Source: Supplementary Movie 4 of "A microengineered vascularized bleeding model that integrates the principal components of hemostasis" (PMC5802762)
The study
The authors grow a confluent layer of human endothelial cells in a microfluidic channel, open a pneumatic valve in its side to make a mechanical wound, perfuse human whole blood, and film bleeding and clot formation by confocal microscopy.

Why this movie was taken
It follows platelets at the wound in blood from a healthy donor treated with eptifibatide (10 µg/ml), an anti-platelet drug that antagonises integrin αIIbβ3; a companion movie shows control blood. Red is anti-CD41, marking platelets. Green is calcein, loaded into only 1-2% of the platelets so that single ones can be tracked. In this device blood flows along a horizontal vascular channel (150 µm wide) and, after injury, also vertically through the wound into an outlet channel. The movie opens with a title card; a clock in seconds is printed on the frames, the last reading 1200 s. Images were taken about every 10 s. No scale bar is visible in the frames seen.

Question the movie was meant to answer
How do platelets behave at the wound over time in eptifibatide-treated blood, and do individually labelled ones change position after joining the clot?

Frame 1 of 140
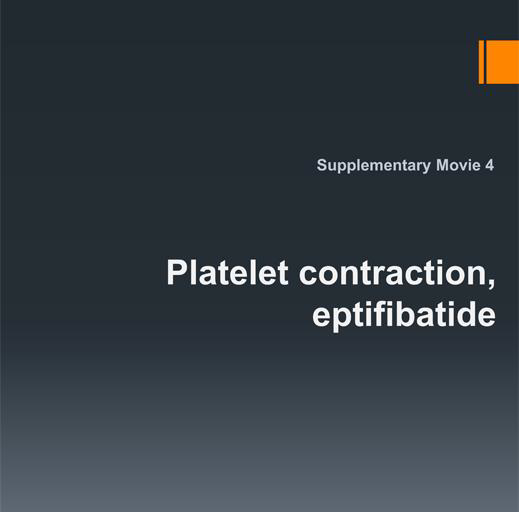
Platelets in this system meet a mechanical hole torn in a confluent endothelial layer, as whole blood flows along the vessel channel and escapes through the wound. Intact endothelium keeps platelets quiet. At an injury, platelets are known to stick first through GPIb to von Willebrand factor and through collagen receptors to exposed matrix, then become activated by thrombin, ADP and thromboxane. Activation switches integrin αIIbβ3 into its high-affinity form, which binds fibrinogen and fibrin, bridging platelet to platelet and coupling the actomyosin cytoskeleton to the clot so that it can contract.

Eptifibatide occupies the ligand site of αIIbβ3, so it should spare initial adhesion and much of the coagulation cascade while weakening aggregation and force transmission. Anti-CD41 recognises the αIIb subunit itself, so its signal reports where platelets accumulate, not whether they are activated. The sparse calcein-loaded platelets serve as tracers: inward movement together would suggest contraction, whereas downstream drift or disappearance would suggest slipping or detachment.

No blood or wound is visible yet. The frame is a title card reading "Platelet contraction, eptifibatide", which names the process being tested but shows nothing about whether these platelets contract.

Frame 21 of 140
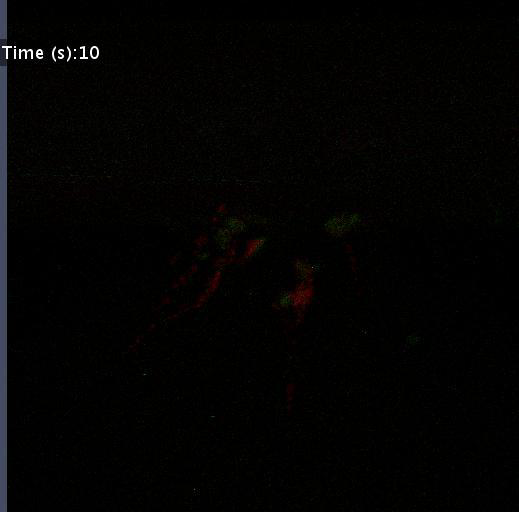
By 10 s on the clock, platelets are already being captured where blood leaves the vessel, despite eptifibatide. CD41 marks a few separate patches and beaded strings around the opening, several drawn out toward the outlet, while the vessel lumen shows no comparable deposit. That fits adhesion confined to injured surface, with intact endothelium remaining non-adhesive.

Capture this early probably relies on GPIb binding von Willebrand factor and on collagen receptors, neither of which the drug blocks. The strings may be platelets tethered along stretched von Willebrand factor or shreds of torn wall pulled by the escaping blood; one frame cannot exclude platelets blurred in transit. The wound is far from plugged, but at 10 s this says nothing yet about the drug.

Calcein signal lies among and beside these deposits. Some patches look too broad and diffuse to be single platelets, so they may be small groups, out-of-focus cells or endothelial remnants. Contraction cannot be judged until tracers are followed.

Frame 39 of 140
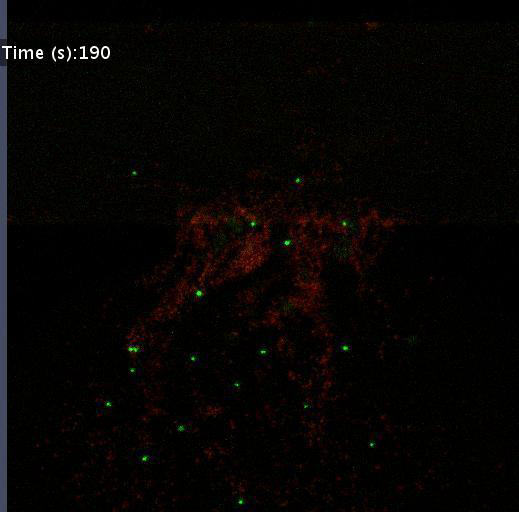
The wound is accumulating platelets by adhesion, but the deposit is not yet contracting. CD41 increases quickly by 40 s and then more gradually, thickening the early strings and patches and creeping along the torn vessel margin. Those strings stay rooted as they thicken, so they were not merely platelets blurred in transit. Dark gaps remain between them, and scattered platelets keep appearing in the outlet, suggesting blood still escapes.

Most calcein-loaded platelets hold position once captured, including three sites along one strand from 40 s onward. They do not converge. One at the wound mouth slides about 6 µm along the vessel axis between 100 and 190 s, and one of an adjacent pair in the neck, seen at 130 s, is gone by 140 s, consistent with weak hold or detachment. αIIbβ3 blockade probably leaves GPIb and collagen-receptor adhesion to capture platelets while limiting cohesion; without the control, that cause is unproven.

The broad, faint calcein-channel patches seen at 10 s are probably vessel-wall remnants rather than tracer platelets. One on the far side of the opening splits and its larger part is drawn roughly 20 µm into the wound between 10 and 40 s, as a loose flap would be by escaping blood; it then stays there while CD41 outlines it.

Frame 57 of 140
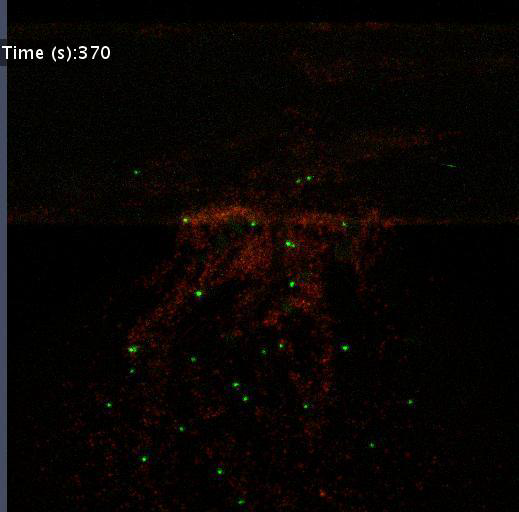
The deposit is now growing mainly on its blood-facing side, while the platelets captured earlier stay put. CD41 rises steadily along the vessel edge of the wound, most on one shoulder, whereas the strands reaching into the outlet thicken less and keep their dark gaps. Fresh platelets are probably delivered fastest where vessel blood turns into the wound. Faint CD41 bands also spread along the vessel, perhaps adhesion to damaged wall above or below the opening.

New calcein-loaded platelets join beside older ones near the opening by 220 s and at the rim's shoulder by 250 s. Several lodge in the outlet between 220 and 240 s, so escaping blood still carries platelets through. Two newcomers near the opening shift slightly between 220 and 250 s, then hold. Another, caught in the wound neck at 350 s, slides about 8 µm toward the outlet by 370 s, the opposite of an inward pull, suggesting a new bond yielding to the outflow.

Established tracers keep their spacing, so there is still no collective inward pull. This fits adhesion without effective αIIbβ3 force transmission, though contraction could simply be late. Streaked tracers show the vessel is still perfused.

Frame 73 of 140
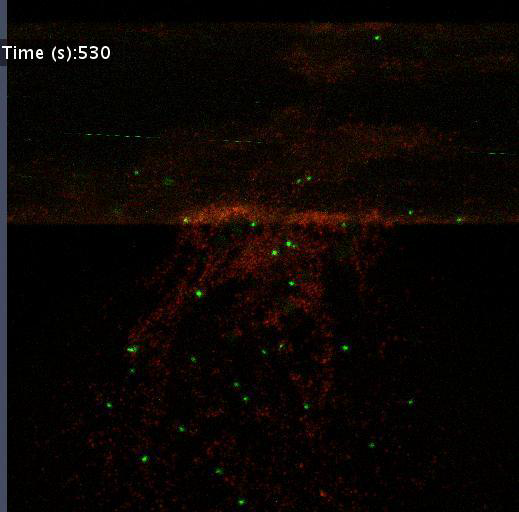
The vessel side of the deposit is gaining platelets fastest, while the platelets already in the wound stay locked in place. The CD41 band along the vessel edge thickens by about half and becomes more continuous across the opening, and the fainter CD41 bands spreading over the vessel, including a patch by the opposite wall, nearly double. The outlet strands barely change, level off after about 450 s and keep their gaps. Platelet delivery or capture has probably moved from the outlet to the vessel wall.

One new calcein-loaded platelet lodges in the wound neck by 400 s and holds there, with no settling shift visible. The other clear newcomers attach to the vessel wall: one beyond the rim by 400 s, another nearer it by 500 s, and one on the opposite wall by 500 s. Adhesion therefore extends past the opening, probably onto damaged or activated endothelium.

No clear new tracer settles deeper in the outlet, perhaps because less blood escapes there, though so few tracers could miss arrivals. Streaks show that vessel flow continues. Established tracers keep their spacing to almost 9 min, weakening the late-contraction alternative and fitting impaired αIIbβ3 force transmission. They also show little slippage, so whatever anchors them resists the remaining flow.

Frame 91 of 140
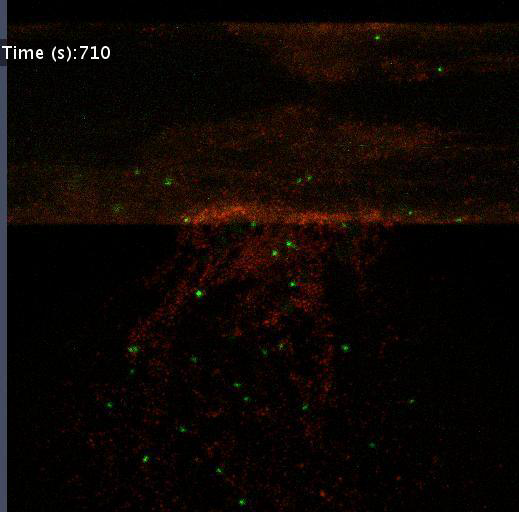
Platelet deposition continues mainly on the vessel side, while the clot in the wound is nearly static. CD41 keeps spreading as a diffuse haze along both sides of the vessel, rising by about half and clearest by 710 s, whereas the band across the opening gains little and the outlet strands keep their gaps. The haze is probably platelets sticking to damaged or activated wall partly out of focus, though more platelets in the overlying blood could contribute.

One new calcein-loaded platelet attaches near the wall opposite the wound by 590 s and stays. Two others appear as compact spots within the vessel at 590 s and are gone by 600 s, and a third at 640 s is gone by 650 s. They may be platelets that tether to the wall for seconds and let go, which GPIb-type bonds allow with or without the drug; slow-moving platelets could look similar. Streaks at 620 and 680 s show blood still moving.

Established tracers keep their spacing to nearly 12 min and no clear newcomer settles in the outlet, so there is still neither measurable contraction nor general slippage.

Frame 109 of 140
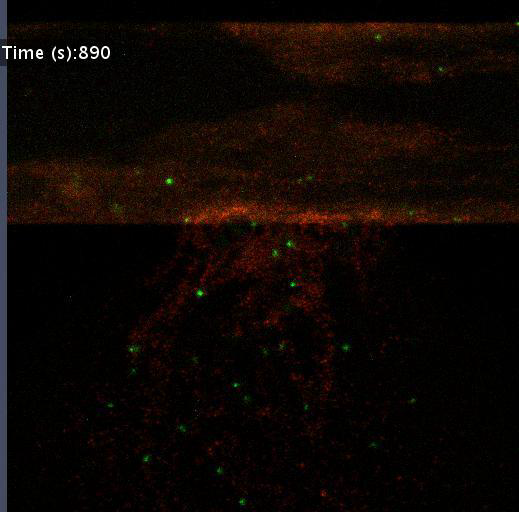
The wound deposit has reached a plateau: its platelets are held, but they are neither contracting nor being replaced at a visible rate. Calcein-loaded platelets in the neck and outlet keep their spacing from 710 to 890 s, within about a platelet's width, and no clear newcomer settles there. CD41 strands keep their gaps and dim by 10-15%. Because the tracers stay in place, bleaching or focus explains this better than embolization.

CD41 still rises on the vessel side, mainly in a diffuse patch along the wall beside the wound and along the opposite wall, so the wall keeps collecting platelets after the wound has stopped. One new tracer lodges on the opposite wall, far along it from the wound, by 800 s and stays. Streaks through 850 s show that the lumen still carries flow.

Near the rim, one wall-bound tracer becomes more compact and about twice as bright without moving, while its neighbor and most wound tracers fade. Opposite changes at fixed positions suggest a slow shift of the focal plane between platelets at different depths, rather than a cell rounding up or detaching, though some dye loss is possible. Nearly 15 min without convergence makes delayed contraction less likely, fitting blocked αIIbβ3 force transmission, although the control is still needed.

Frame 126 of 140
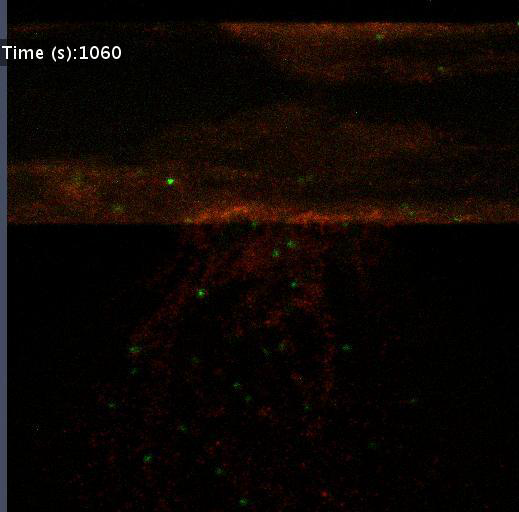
The wound deposit is essentially static: its platelets stay anchored without contracting, and none visibly break away. From 890 to 1060 s, tracers in the neck and outlet keep their spacing. Wall-bound tracers on both sides of the vessel share much the same tiny offset, so it is field drift rather than platelet movement. The CD41 gaps neither close nor widen. Nearly 18 min without convergence fits blocked αIIbβ3 force transmission, while the persistent hold suggests stable adhesion, perhaps through matrix receptors or fibrin, which is not labelled here.

Many tracers dim in place, most clearly the one at the rim, and the wound's CD41 weakens by about 15%. The bright wall-bound tracer does not dim, and the diffuse CD41 patch on the wall beside it brightens slightly. Defocus of the wound plane therefore explains the fading better than bleaching or calcein leakage, and fading is not evidence of detachment.

A blurred calcein spot beside a wall tracer near the opposite rim is visible through most of this interval, so it is not a fresh arrival at 1060 s; it is probably a platelet or remnant lying out of the focal plane. No clear flow streaks appear from 890 s on, so blood may be slowing, though sparse labelling could miss passing platelets.

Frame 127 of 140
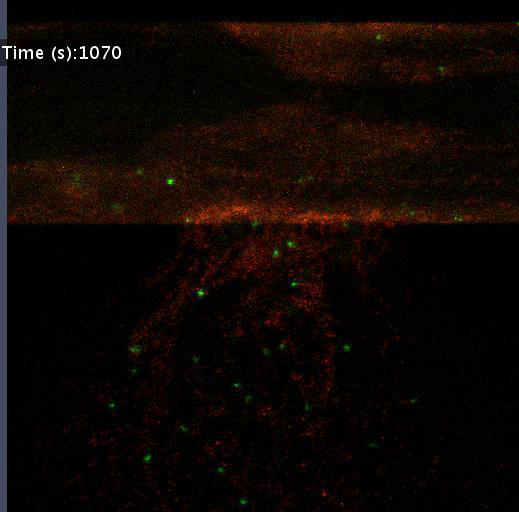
The wound platelets remain anchored over these 10 s, with neither contraction nor release visible. Calcein-loaded platelets in the neck and outlet keep their spacing, and the CD41 strands keep the same gaps.

What changes is clarity. CD41 along the opening and in the outlet rises by a quarter in the neck within one 10-s step, and several outlet tracers and the rim tracer become sharper and brighter in place. Bleached or leaked dye would not return, so much of the earlier dimming was defocus, and those platelets are probably still intact enough to hold calcein. The diffuse CD41 patch on the vessel wall dims at the same moment, so it lies at a different depth from the wound deposit.

On the vessel side, the tracer near the bright wall-bound platelet becomes distinct again. It has been held at that site since about 120 s, so this is refocusing, not a platelet settling. The blurred spot near the opposite rim becomes fainter as the wound sharpens, as an object outside this plane would, so its fading does not show detachment. No flow streaks are evident, which with such sparse labelling leaves the state of flow open.

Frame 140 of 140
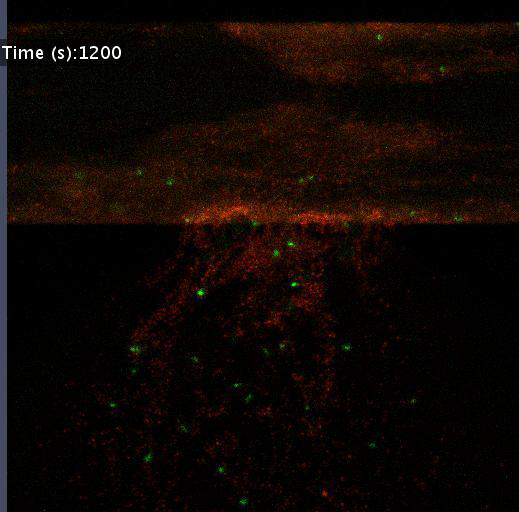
The wound platelets finish the 20-minute recording anchored but uncontracted. Through 1200 s, calcein-loaded platelets in the neck and outlet keep their spacing, no clear newcomer settles among them, and the CD41 strands retain their gaps. CD41 in the neck returns to about its mid-movie level, so the wound has lost little platelet mass. Apart from the few early shifts and losses, labelled platelets in this eptifibatide-treated blood therefore mostly stayed where they joined. In the companion control run, by contrast, tracers along the rim moved up to about 20 µm toward the wound. That fits blocked αIIbβ3 force transmission with adhesion through other receptors, though it is one run of each, and persistent gaps do not show whether bleeding stopped.

One platelet changes abruptly. The bright wall-bound tracer near the rim holds most of its signal to 1190 s, then loses about half by 1200 s without moving. Nearby tracers do not fade with it, so general defocus or bleaching is unlikely. Its membrane may have become leaky, as in procoagulant or dying platelets, releasing calcein; detachment of one of two overlapping platelets is also possible. This rests on the last frame alone, so whether the loss lasted is unknown. The adjacent tracer, held since about 120 s, stays in place.

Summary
In this device, escaping blood delivers platelets to torn endothelium. Adhesion receptors such as GPIb and collagen receptors are known to capture them, while αIIbβ3 binds platelets together and transmits contractile force; eptifibatide markedly inhibits clot retraction in other work (PMC8394358). Despite the drug, CD41-positive strings and patches formed around the wound by 10 s, thickened quickly to 40 s, then grew more slowly, while a probable wall flap was drawn about 20 µm into the wound. From about 190 to 370 s, CD41 rose mainly along the blood-facing edge. After about 450 s the outlet levelled off, while diffuse CD41 kept spreading over both sides of the vessel to about 800 s or later and individual platelets attached to its wall. The wound's gapped network persisted to 1200 s, with no collective contraction or gross breakup. Its slow dimming to 1060 s was largely defocus, since most of the CD41 signal returned from 1070 s. Flow streaks were seen to 850 s and not after; they also become scarce late in the control, so whether flow or bleeding stopped remains unknown. A straight brightness step where vessel meets wound, present even in background, makes CD41 intensities on its two sides unsafe to compare.

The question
Largely answered for this run. Platelets adhered within seconds and accumulated as a loose, gapped deposit. Most individually labelled platelets kept their positions: after removing shared field drift, none of 19 tracers followed from 280 to 1200 s moved more than about 2.5 µm. Exceptions were early: one slid about 6 µm along the wound mouth from 100 to 190 s, one of a pair was lost by 140 s, two newcomers shifted slightly between 220 and 250 s, and one slid about 8 µm toward the outlet between 350 and 370 s. None of these was a collective inward movement. In the companion control run, 13 of 94 tracers moved more than about 4 µm over the same period, and several on the downstream side of the rim moved upstream toward the wound, up to about 20 µm. The contrast fits αIIbβ3 blockade attenuating contraction. It is one run of each, with only a few tracers at the eptifibatide rim, and out-of-plane movements could be missed.

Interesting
1. The open network held its shape for 20 minutes despite αIIbβ3 antagonism. Matrix receptors, von Willebrand factor or fibrin may anchor it. Persistence is clear; the anchor is unknown. Label fibrin and von Willebrand factor, and block GPIb, GPVI or thrombin separately.

2. CD41 spread over the vessel with sharply bounded clear zones, including along the wall opposite the wound. One wall patch dimmed at 1070 s just as the wound sharpened, so it lies at another depth. Endothelial damage or local flow may pattern adhesion; the cause is unclear. Map endothelial coverage and von Willebrand factor with z-stacks, and compare with flow simulations and an unwounded vessel.

3. One wall-bound tracer near the rim, blurred when it became steadily visible at about 520 s, grew compact and bright while others dimmed, probably through a focus shift. It then lost about half its signal between 1190 and 1200 s without moving, while its neighbour, held since 120 s, did not change. Calcein leakage from a procoagulant platelet is possible; confidence is low, since this is the last frame and an overlapping platelet could have left. Record longer, and add annexin V and a calcium dye.

